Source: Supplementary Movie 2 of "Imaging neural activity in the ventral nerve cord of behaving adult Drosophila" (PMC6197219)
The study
The authors open the dorsal thorax of adult female Drosophila, removing flight muscle and part of the gut, to image the ventral nerve cord (VNC) by 2-photon microscopy while the tethered fly moves its legs on an air-supported foam ball.

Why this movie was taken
To show imaging of one horizontal section of the VNC, in the prothoracic neuromere, with synchronized behavior. Genotype GMR57C10>GCaMP6s; tdTomato (pan-neuronal). Top-left: raw fluorescence, GCaMP6s (cyan, calcium sensor) and tdTomato (red, activity-independent anatomical reference). Top-right: GCaMP6s %∆F/F, color scale about -40 (blue) to 280 (red). Bottom-left: side-view infrared video of the fly, with time in seconds; a red box above it marks an air puff. Bottom-right: forward (red), sideways (blue) and rotational (green) velocities from ball movement; the dashed vertical line marks the current time, so traces to its right are still to come. Images were computationally registered to correct tissue motion. The clock runs from 60.17 to 182.51 s. No scale bar; imaging rate and playback speed are not given here.

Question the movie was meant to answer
Does the calcium signal in this section change over time, where, and how does it relate to what the fly is doing?

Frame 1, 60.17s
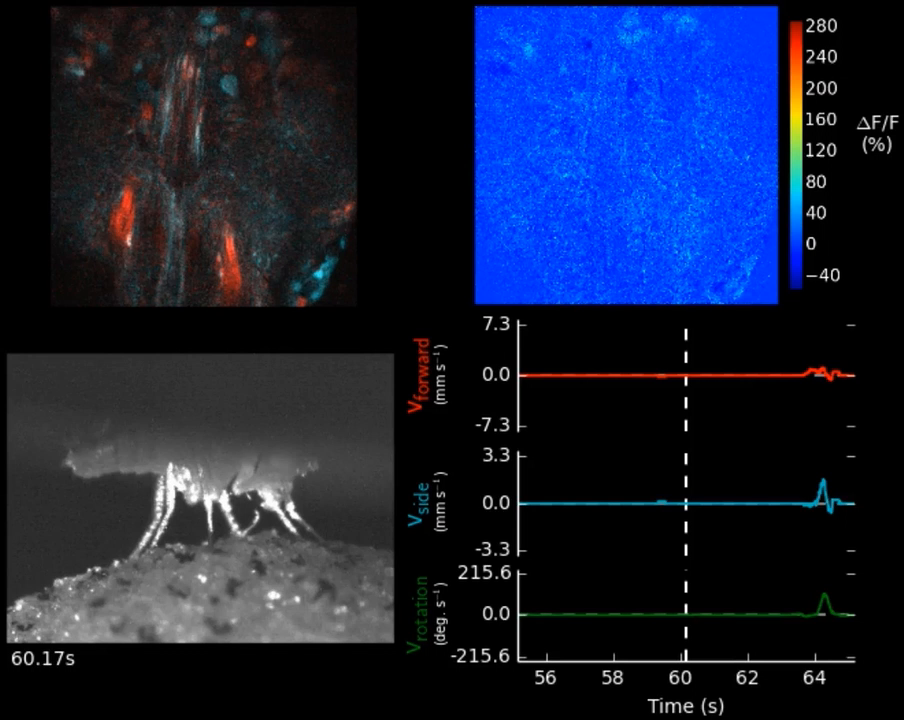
The prothoracic neuromere is the front-leg segment of the fly's ventral nerve cord. Here, descending axons from the brain meet leg sensory input, and local interneurons and motor neurons turn both into posture, stepping and grooming, while ascending neurons report back to the brain. In this section, fibres run lengthwise along the midline between broad lateral neuropils, where neurites and synapses are too fine to separate, and rounded cell bodies lie mainly toward one end and along one lateral edge. Because the driver is pan-neuronal, GCaMP6s pools calcium entry from many neuron types. It lags and outlasts spiking, so it reports bouts of activity better than single steps. tdTomato ignores calcium and so helps separate activity from tissue motion. The experiment probes whether the calcium signal in these compartments follows movement or an air puff.

The fly is now at rest: its legs stand on the ball, all three velocities are flat at zero, and no puff is marked. The circuit is correspondingly quiet, with ΔF/F near baseline throughout and only faint elevation in some cell bodies. GCaMP6s brightness in some somata probably reflects expression or resting calcium rather than a response. Standing still needs some motor neuron tone, but steady firing would be absorbed into the baseline. The traces show a brief turn coming near 64 s.

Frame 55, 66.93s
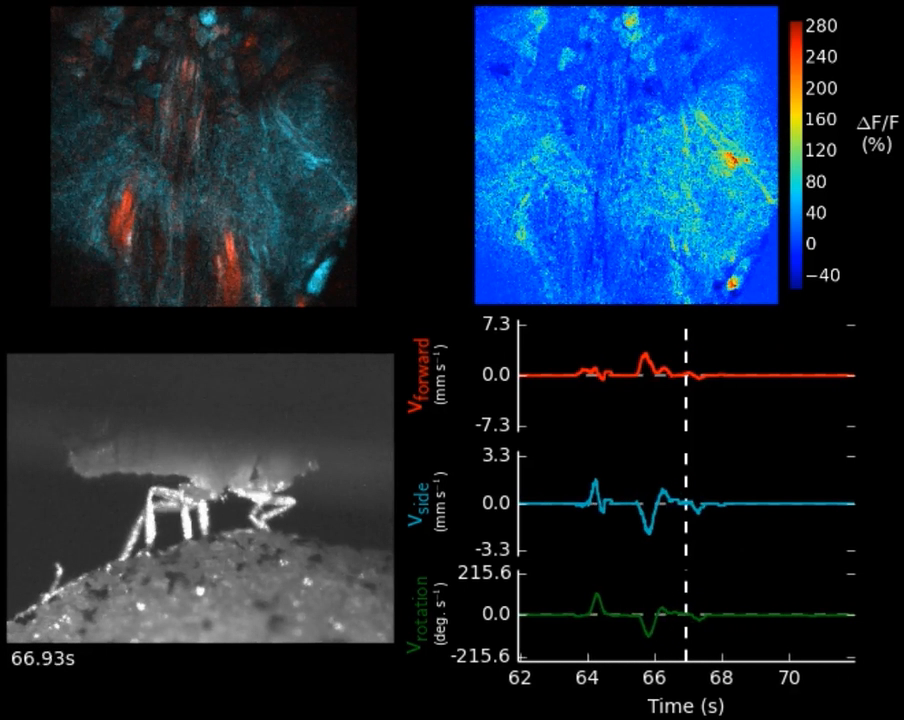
The front-leg circuit has switched from rest to a sustained, uneven burst of activity with no air puff marked, so the movement was probably self-initiated. The calcium image refreshes only about once per second, so the order of events is known only to that precision. GCaMP6s first rises in one lateral neuropil in the image that appears at 63.17 s, while the legs are still planted and only the mouthparts move, probably a proboscis extension. The legs shift from about 63.4 s and the ball from about 63.9 s. The opposite neuropil joins by 64.20 s, and both strengthen through the two brief turns. The strongest responses follow thin neurites reaching the lateral edge of the first side, probably motor neuron dendrites or leg sensory axons. Midline tracts change much less, and tdTomato shows no matching neuropil rise, so this is calcium rather than tissue motion. A lateral cell body also exceeds 200% ΔF/F, but its outline changes, so displacement may contribute there.

The front legs are now flexed near the head and a hind leg trails behind, yet ball velocity is almost zero. Activity therefore outlasts the turns, through indicator decay, continuing leg movement or both. The asymmetry may reflect unequal leg use, but a tilted section could also produce it.

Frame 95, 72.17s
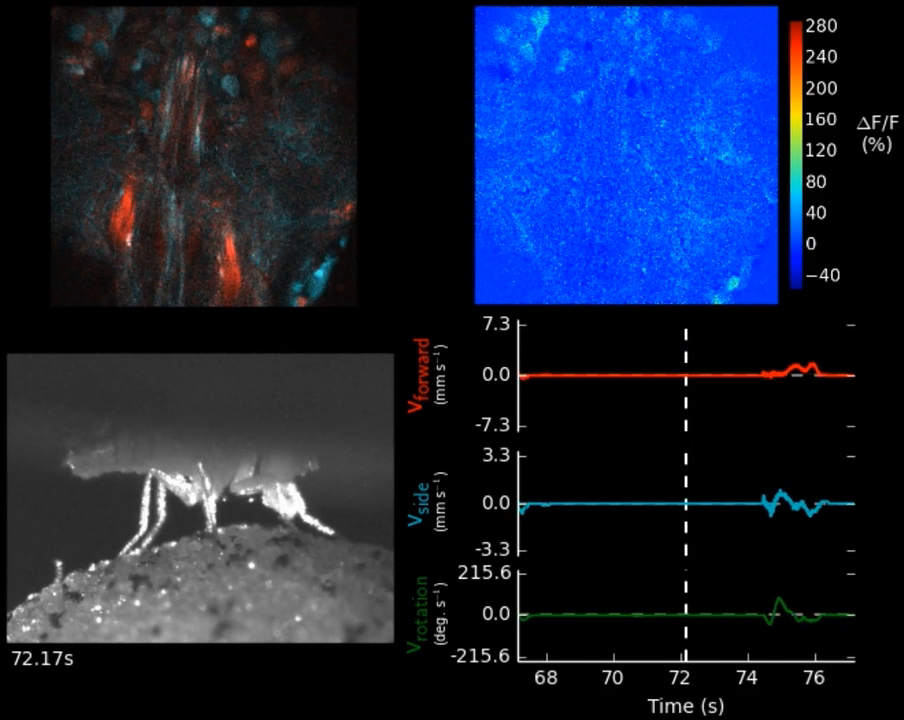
The front-leg circuit has returned to rest, showing that the earlier activity belonged to a bout of movement. The fly plants its flexed front legs back on the ball by about 67.5 s, and the small velocity deflection near 67.3 s is the last. At that point both lateral neuropils are still strongly active, so the signal outlasting the turns partly accompanied this leg placement.

With the front legs then holding still, ΔF/F falls steadily on both sides with a half-time of about 2 s and is near baseline by 72.17 s. The lateral neurites remain visible longest, but they decay at the same rate as the diffuse neuropil, so they persist because they started highest. The rate fits calcium clearance plus slow GCaMP6s unbinding, though some spiking may have tapered off too.

A hind leg shifts around 71 s without an obvious rise here, as expected if this neuromere mainly serves the front legs. The mouthparts also protrude from about 71.4 s, probably a proboscis extension, again without a rise; proboscis motor neurons lie in the brain, so little response is expected in this segment. The cell bodies' outlines have changed, so their earlier peaks may partly reflect residual depth shift. Movement resumes near 74.4 s.

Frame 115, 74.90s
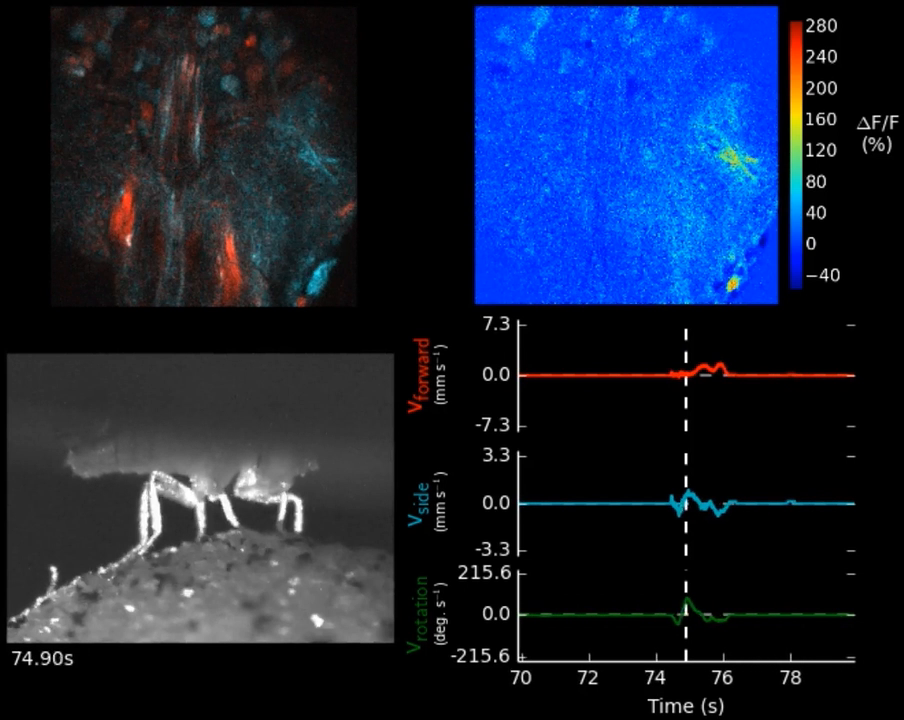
The front-leg circuit has started a second bout, again with no puff marked, and the same lateral neuropil leads. In the calcium image that appears at 74.06 s, that neuropil and the same thin lateral neurites have risen, the neurites to roughly 120-160%, while the front legs still hold the posture they have kept since the last bout. The legs and ball move only after 74.36 s. Calcium is therefore shown rising before any visible leg movement. This could be premotor or motor activity that precedes the step, or tension building in a planted leg. But an image that takes about a second to acquire may be displayed from the start of its acquisition, so the lead is not secure, and motor drive and proprioceptive feedback cannot be separated.

The fly has now stepped into a new stance and rotation is at its peak, but no new calcium image has appeared since 74.06 s, so the map does not yet report the turn. In this image the opposite neuropil is near baseline and midline tracts have changed little. The repeated lead fits unequal leg drive, although a tilted section remains possible. The lateral cell body brightens again, but below-baseline values beside it suggest tissue displacement contributes.

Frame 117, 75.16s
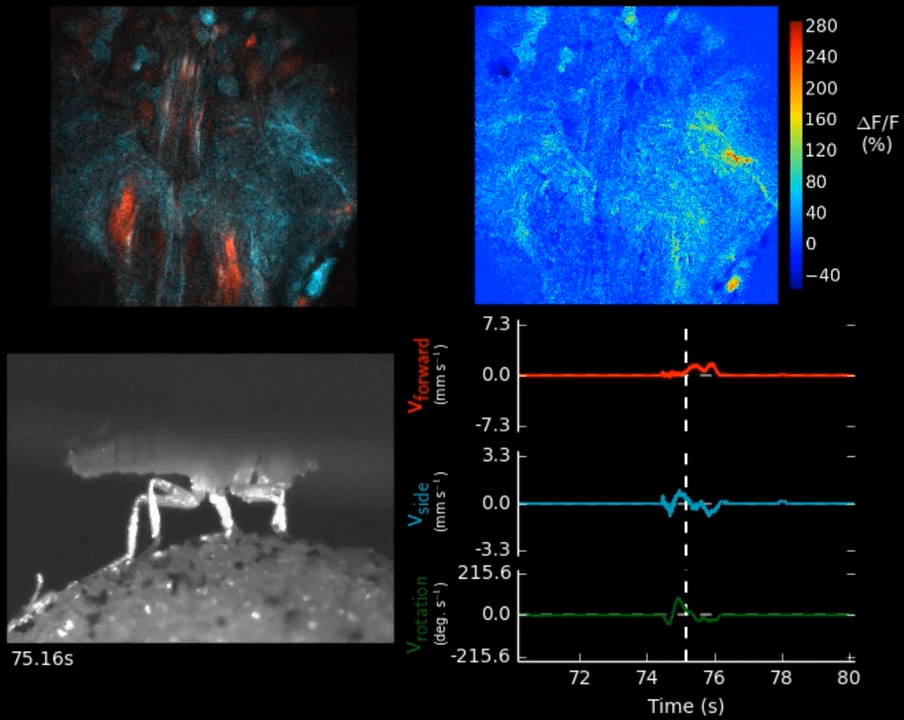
The front-leg circuit is now recruited on both sides as the fly goes from turning to walking forward. Rotation has fallen from its peak while forward velocity begins to climb, and the legs take up a new stance. This is the first new calcium image since 74.06 s, so its changes built up over about a second that includes the whole turn, not over the last quarter of a second. The leading neuropil has brightened further: its thin neurites pass 200% ΔF/F and now stand out all the way to the lateral edge, as expected if a front-leg nerve enters or leaves there. The opposite neuropil, near baseline before, reaches roughly 40-100% in places, and a lengthwise strip behind the leading neuropil also brightens, possibly axons linking leg segments.

Recruitment therefore continued to build through the turn. Given GCaMP6s's slow rise, the increase probably integrates motor drive and leg feedback from the turn as well as the new steps. tdTomato shows no matching neuropil rise, although altered somata and a below-baseline spot among them suggest some local displacement.

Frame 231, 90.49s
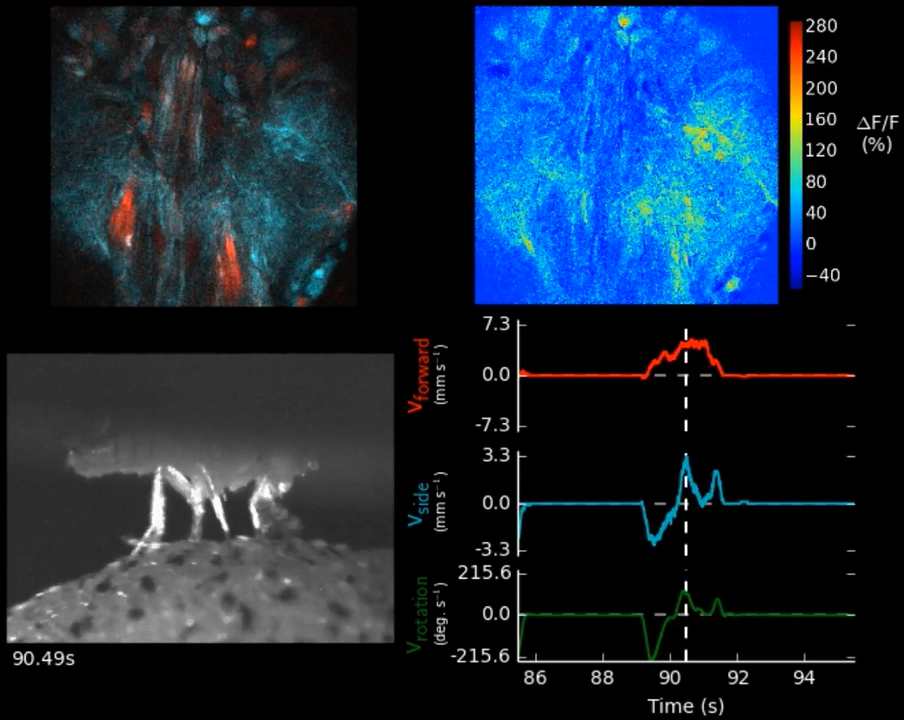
The front-leg circuit is now driving the fastest walk so far, and activity has spread through most of the neuropil on both sides. Between bouts the circuit rests, nearing baseline by about 80 s. At 82.09 s only the usual lateral neuropil has risen, again shown before the legs visibly move at about 82.5 s; the opposite side joins by 83.23 s.

A brief air puff is marked at 84.23 s, while both sides are still active from that movement. The front legs then shift, reach forward by 85.13 s, and the fly turns sharply near 85.5 s. Over the same second the opposite neuropil rises from about 25 to 36% on average, its rear lateral strand from 38 to 61% and the strip behind the leading side from 41 to 52%, while the leading neurites do not rise. The earlier turn at 75 s brought a similar or larger rise without a puff. The puff may therefore have prompted the turn, but a direct sensory response cannot be separated from leg use. Both sides fade again by 87.99 s.

The walk starts near 89.2 s with no puff marked. Forward speed is now about 4-5 mm/s, yet the lateral neurites peak lower than at 75.16 s. Instead, the lateral neuropil and the strip reach roughly 100-180%, and the opposite side about 60-120%, so walking appears to engage more neurons, probably interneurons, motor neurons and leg afferents together. Midline tracts stay weaker. The same side still leads although the 85 s turn was opposite to that at 75 s, so turn direction alone cannot explain the asymmetry; section tilt gains weight.

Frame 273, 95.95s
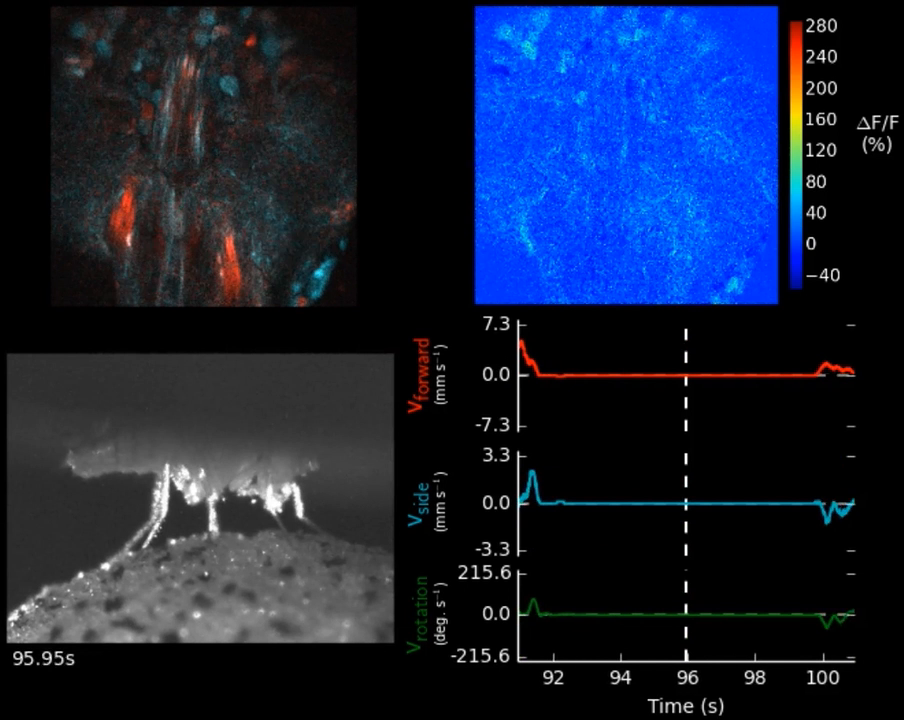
The front-leg circuit peaks during the walking bout and then relaxes fully. In the image that appears at 91.02 s, with forward speed still about 4-5 mm/s, ΔF/F is higher than before on both sides: about 160-200% in the lateral neurites and the strip behind them, and over 200% in a thin strand along the rear lateral edge of the opposite neuropil. GCaMP6s probably sums calcium over successive steps; with one image per second, any lag behind the fastest walking cannot be measured. The opposite side can respond strongly, so the imbalance is regional rather than fixed.

The ball stops near 91.6 s and the legs hold still from at least 92.36 s, when much of the signal remains. Activity then fades almost everywhere together, losing about a third each second (a half-time near 2 s), and nears baseline by 95.95 s; the opposite strand stands out longest, having started high. This smooth decline without leg movement matches the earlier one and fits indicator decay after firing falls, arguing that standing itself adds little visible calcium above baseline. The next movement begins near 100 s.

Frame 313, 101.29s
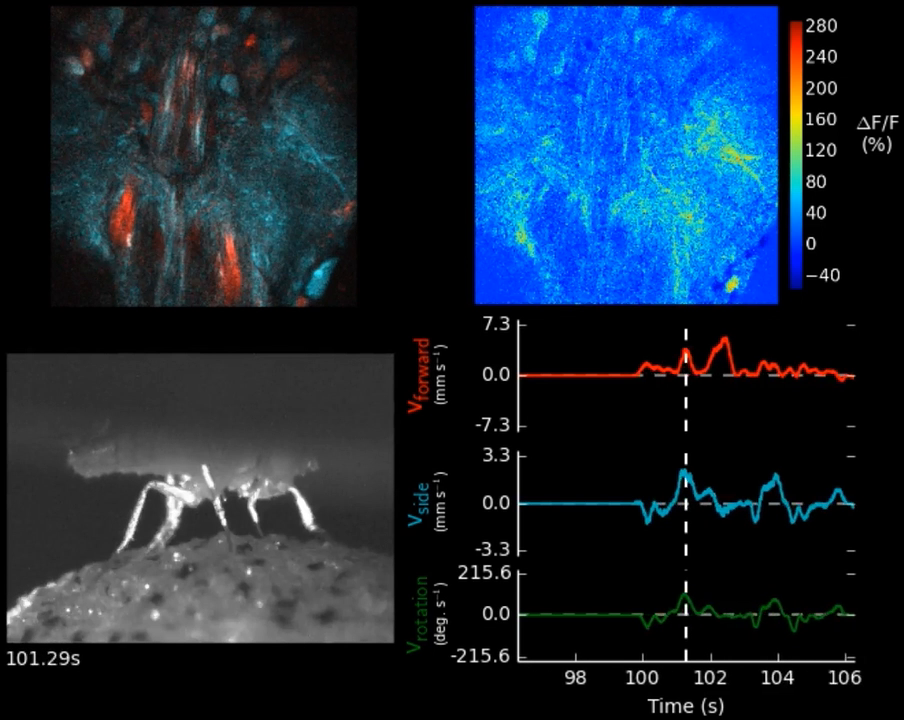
The front-leg circuit stays quiet for several seconds and then switches on abruptly for another bout, with no puff marked. The mouthparts protrude around 97.1-97.6 s, probably a proboscis extension, while the front legs stay planted, and ΔF/F remains near baseline through 99.72 s. This fits a circuit that serves the front legs rather than the mouthparts.

By 100.02 s the legs and ball are moving, and the usual lateral neuropil has already risen, its neurites to about 120-160%. This rise from baseline between two successive images, about one second apart, contrasts with the slow decay after the last bout. The opposite neuropil lags by one image, but by 101.05 s it is recruited, including its rear lateral strand, and the strip behind the leading side strengthens.

By 101.29 s rotation has reversed and forward speed has reached about 4 mm/s, so the opposite side's delay could reflect the turn reversal or progressive recruitment as stepping builds. Midline tracts remain weak. The lateral cell body brightens beside below-baseline pixels, again suggesting some displacement.

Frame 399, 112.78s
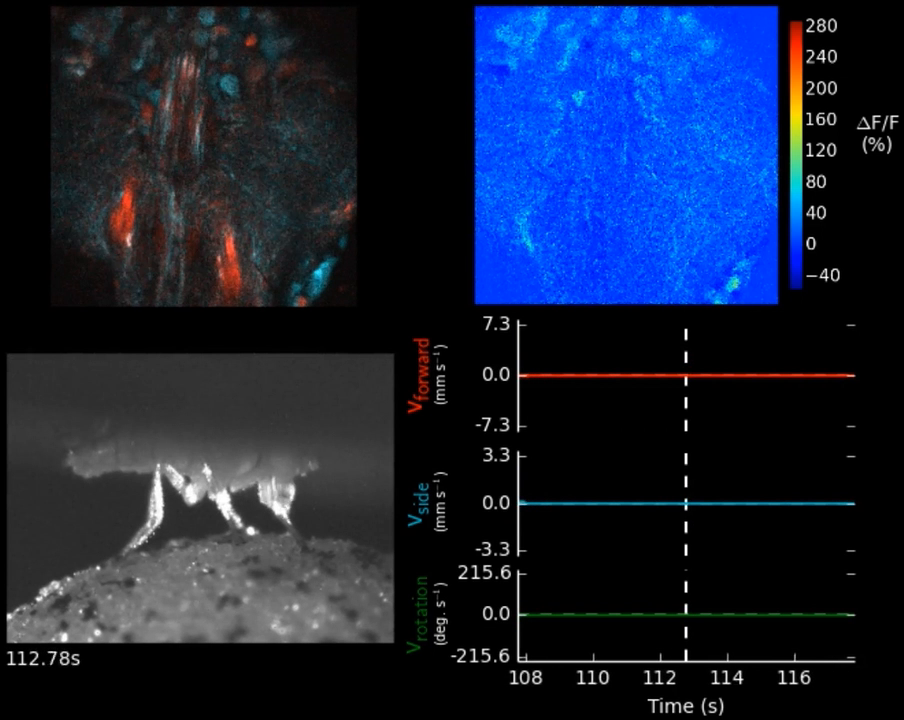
The front-leg circuit stays strongly active after walking ends because the fly goes from stepping to rubbing its front legs together, so its output is tied to front-leg use rather than locomotion alone. Forward speed peaks near 102.4 s, yet the leading neuropil keeps brightening, its lateral neurites passing 200% ΔF/F by 104.88 s as speed falls. From about 106.4 to 108.0 s the ball is nearly still while both front legs extend ahead of the head and scissor against each other, as in grooming; in other work such rubs repeat at 5-7 Hz [PMC8694699], too fast for this indicator and image rate. The leading lateral neuropil holds its level through the rubbing, whereas the strip behind it falls by about half between 104.9 and 107.8 s, so the strip may be tied more to walking. Unloaded legs still need motor drive and send proprioceptive and touch feedback.

Brightened somata lie beside below-baseline pixels, and somata are displaced most while the legs rub, so displacement probably contributes there.

Once the front legs are back down by about 108.5 s, the signal decays with a half-time near 2 s: a third remains at 110.98 s, the opposite rear strand lingering most, and the circuit is nearly quiet at 112.78 s. Holding this new stance again adds little visible calcium.

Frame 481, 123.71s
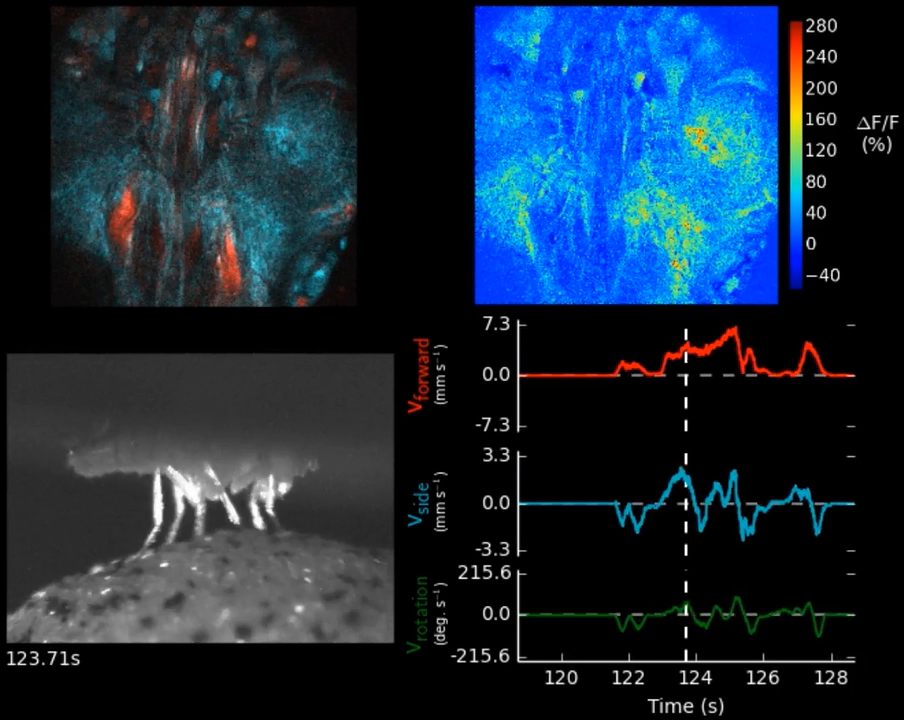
The front-leg circuit stays inactive through a long stance, then is recruited on both sides as the fly starts walking, again with no puff marked. The legs hold one posture from 112.78 to about 121.3 s while the last elevation in the opposite rear strand fades to baseline. The mouthparts protrude near 112.8, 115.7 and 119.2 s, probably proboscis extensions, without raising the signal. This strengthens the case that steady posture adds little calcium above baseline and that mouthpart movement does not drive this segment.

By 121.88 s, about 0.3 s after the ball begins to move, the front legs have stepped forward. The usual leading neuropil and the strip behind it have risen to roughly 60-100% in places, and the opposite side is already weakly active, so its lag is shorter here than in some bouts, although one image per second samples that lag coarsely.

At 123.71 s, with forward speed near 4 mm/s, the strip reaches about 160-240%, rivalling a focal patch in the leading neuropil and exceeding the lateral neurites. Its growth with speed supports a walking-related role, perhaps through intersegmental interneurons or leg afferents, although GCaMP6s also sums calcium from the bout's first movement. Midline tracts remain weak.

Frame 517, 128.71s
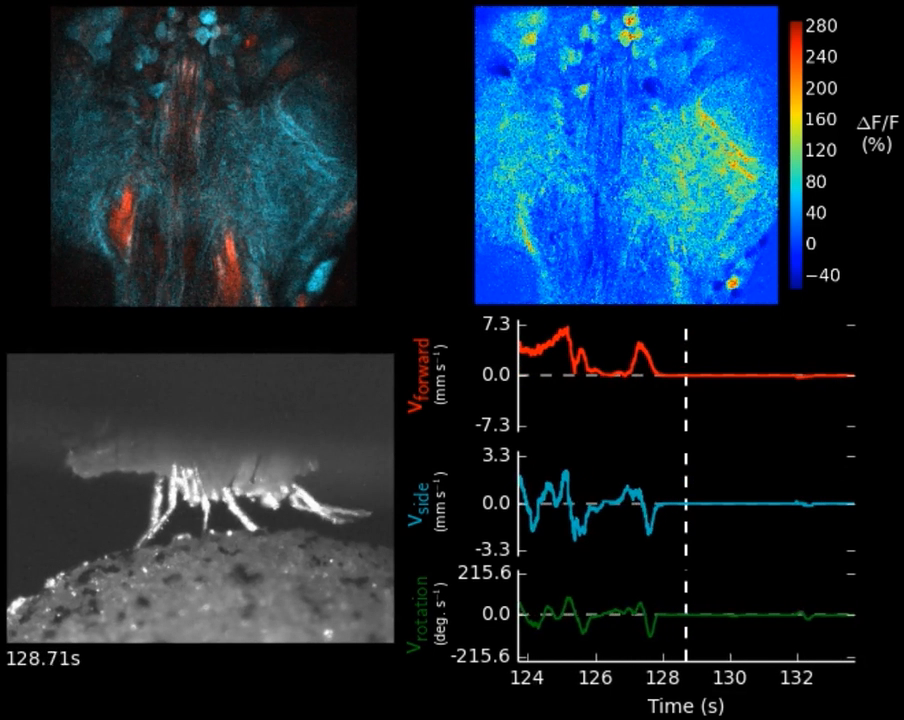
The front-leg circuit carries its strong walking activity into a pause, a brief second walk and then front-leg rubbing. As forward speed climbs to about 7 mm/s near 125.2 s, the strip behind the leading neuropil and the opposite rear strand exceed 200% ΔF/F in places. Both stay high through the pause around 126-127 s, too short for GCaMP6s to clear. After the ball stops near 127.9 s they fade, while lateral neurites still reach about 160-220% at 128.71 s, with both front legs raised ahead of the head and beginning to rub. As at 107 s, this fits motor drive and feedback from unloaded, grooming legs, plus residual calcium.

Displacement, however, confounds part of this switch. The lateral cell body appears above 200% at 126.17 s, nearly disappears by 126.74 s and returns at 127.57 s, while another cell body toward the front end does the reverse and the brightest patch of the leading neuropil moves, as surrounding anatomy changes. That is too fast for the slow decay seen earlier, so these somatic peaks cannot be read as firing. Between moments with similar anatomy the strip still dims, supporting a genuine decline.

